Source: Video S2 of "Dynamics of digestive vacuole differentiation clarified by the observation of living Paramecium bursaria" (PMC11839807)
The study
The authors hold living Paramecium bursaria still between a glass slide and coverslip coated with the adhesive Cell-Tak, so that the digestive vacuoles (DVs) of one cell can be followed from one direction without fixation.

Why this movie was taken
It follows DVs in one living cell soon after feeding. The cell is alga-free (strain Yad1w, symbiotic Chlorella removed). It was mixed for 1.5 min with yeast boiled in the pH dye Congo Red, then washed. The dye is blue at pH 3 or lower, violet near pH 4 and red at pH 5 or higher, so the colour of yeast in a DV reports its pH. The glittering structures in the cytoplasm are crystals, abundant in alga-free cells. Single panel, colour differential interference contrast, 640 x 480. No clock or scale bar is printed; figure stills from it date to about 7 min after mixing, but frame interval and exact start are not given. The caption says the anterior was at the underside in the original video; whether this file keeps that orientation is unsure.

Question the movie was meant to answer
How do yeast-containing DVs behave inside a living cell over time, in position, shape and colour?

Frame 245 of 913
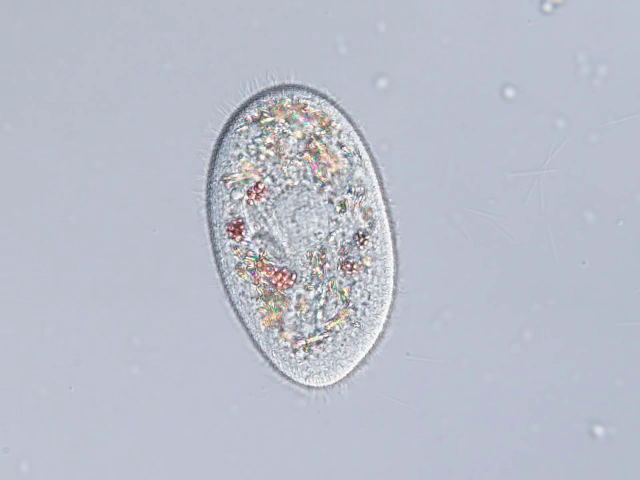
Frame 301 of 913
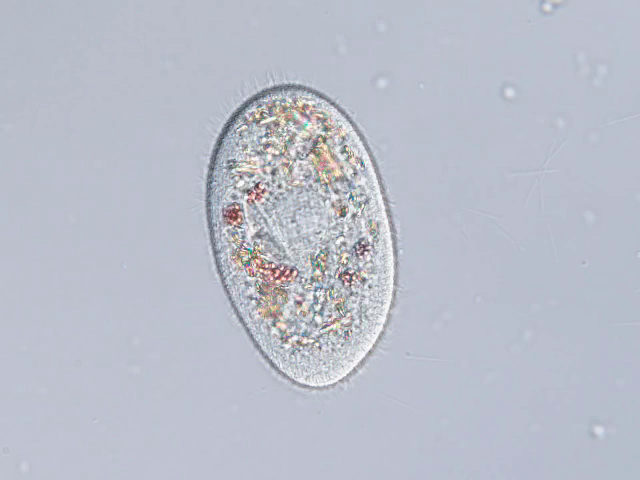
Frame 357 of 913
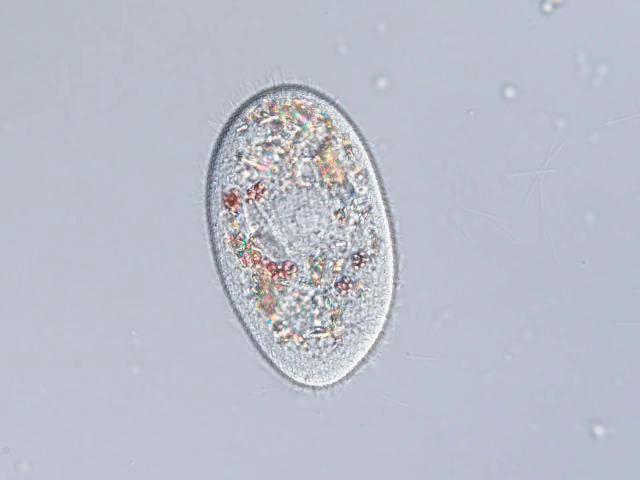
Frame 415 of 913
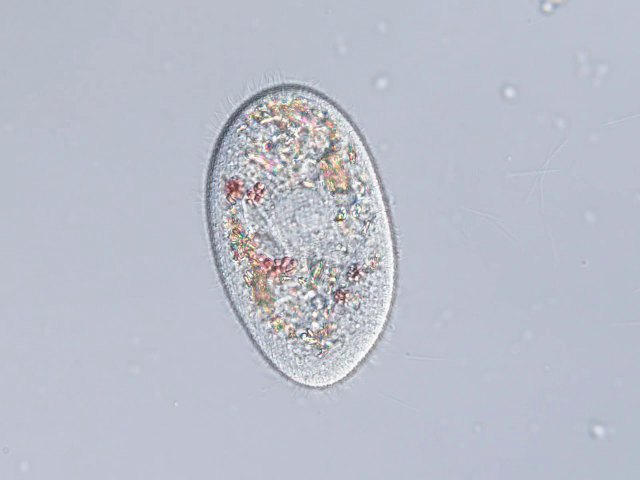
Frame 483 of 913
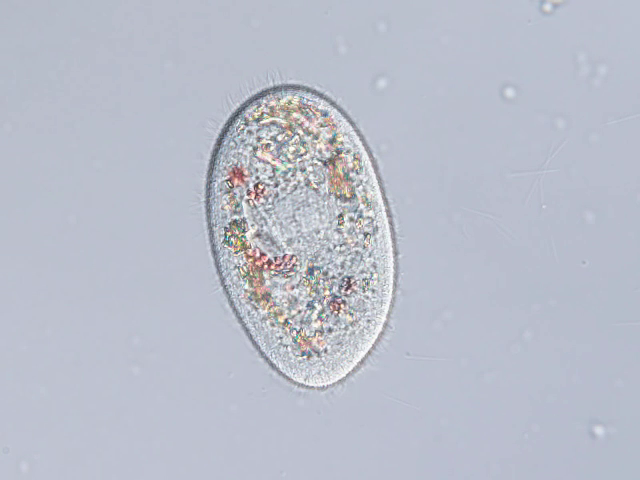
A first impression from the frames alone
One yeast packet lengthens, thins to a single file and parts into a moving group and a parked group. Seen: the large packet barely advances at first, draws into a row (about 301-415), bends, and becomes two groups joined by single-file yeast (574-607). The groups are apart by 652. The leading group then moves up the cortex at about the pace of its surroundings, while the other rounds into a smooth oval in place. Established (from the notes): in P. bursaria, algae and yeast bud from DVs one cell at a time, and this separation moves many yeast at once. Inference: a vacuole held at one end and pulled by the stream at the other could be cut mechanically, dividing its contents. Two adjacent DVs simply parting would look the same, because no membrane is resolved.

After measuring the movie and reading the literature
Food vacuole parts in two beside the gullet
In one living Paramecium, a packet of swallowed yeast lengthens beside the gullet and comes apart into a group that moves away with the flowing cytoplasm and a group that stays put, which is the event the source paper made this movie to show.

What cannot be tested comes first. No vacuole membrane is resolved, and nothing was done to the flow or the cytopharynx. Whether the yeast shared one compartment, and what parted them, is therefore inference. The event is seen once, in one cell; the paper's one other movie does not show it.

A Paramecium packs swallowed yeast into digestive vacuoles that circulate with the streaming cytoplasm. Here a yeast-rich packet lies beside the cytopharynx, the inner end of the feeding apparatus. The first reader saw it lengthen, thin and part, and that is really there. The broad packet of frames 151-245 becomes a bent, notched row by 341-415 and has a neck about one yeast wide around 501-571. A gap opens by 595-619. The red neck narrows from 10-11 pixels to 3 and then to none from frame 601. The outline drifts by no more than about one pixel. The rear group then rounds, its aspect ratio falling from about 1.9-2.1 to 1.22, and stays nearly still to the end.

I first read the speed-up of the leading group, from 0.10-0.13 to 0.19-0.22 pixels per frame, as release of a stretched link. Two controls weaken that. An earlier vacuole travelling nearly the same path also sped up, without any parting. Before parting the leading group was about half as fast as that vacuole in the same place, which suits something holding it back. The difference faded gradually, however, with no step at the break. Flow ahead of the packet also slowed around frames 385-480 and recovered. Material beside the rear group had drifted the same way early in the movie, so its withdrawal need not be recoil.

In the other movie, two red groups come together until they look like one mass. Touching vacuoles can therefore pass for one in this kind of image. I put one divided vacuole at about 0.6 and two adjoining vacuoles at about 0.35.

The finding is the purpose of the movie. Figure 6 is titled 'Moments when one DV is divided into two' and shows this packet. The text says the vacuole hit the cytopharynx while carried by streaming, which triggered its tearing into two, and that the mechanism is unknown. Both the observation and the mechanical idea are in print. What remains is the timing of the narrowing, and that the rear group stays parked here although the caption says both flowed on. A lumen tracer, or counts with streaming stopped, would be needed to go further.

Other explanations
1) Two DVs already touching, later carried apart: about 0.35. For: notch by 341-415; no membrane resolved; in S1 two red groups in contact look like one mass; the left part has a higher blue/green optical-density ratio than the right (1.28-1.50 against 1.14-1.28, frames 201-461), though crystals confound this. Against: the yeast-wide neck and the rounding of the rear group, which adhesion between two DVs could also give. 
2) Active scission (dynamin or actin) of one DV: not separable from tearing; a sub-case of the 0.6. The authors call the mechanism unknown and mention actin; a check reports dynamin in single-cell budding. 
3) Focus or overlap in projection: about 0.05. Against: progressive narrowing, stable outline, persistent gap.

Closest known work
PMC11839807 (opened; the source) is the nearest: same cell, same event, same proposed trigger. Left over are only unplotted measurements: neck width over time, a gradual speed recovery, and rounding and parking of the rear group. 
PMC11678095 (opened at passages): review of single-cell budding, dynamin inhibition and the source's budding video; no several-yeast division in the passages found. 
PMC13515405 (opened at passages): Congo Red yeast and DV acidification in P. tritobursaria; no DV division in the passages found. 
PMC2131778 (opened, search words gave no match; abstract seen): arrest of streaming and algal growth; not DV division. 
PMC12077215 (abstract only, not opened): Salmonella-containing vacuole division with ER help; different cell and mechanism.

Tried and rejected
My earlier claim that the change in speed across the break marks release of tension: weakened by the place and flow controls. Rear-edge withdrawal as recoil: no longer relied on. Red area as a test of one DV, and colour difference as proof of two: both confounded by crystals. Single-template tracks of the right end and rear group: held a fixed x while the object changed, so mask edges were used. The rear-group mask before frame 629 is unstable and was not used. Drift, duplicate frames and focus as causes: rejected. Searches gave no closer paper than the source.

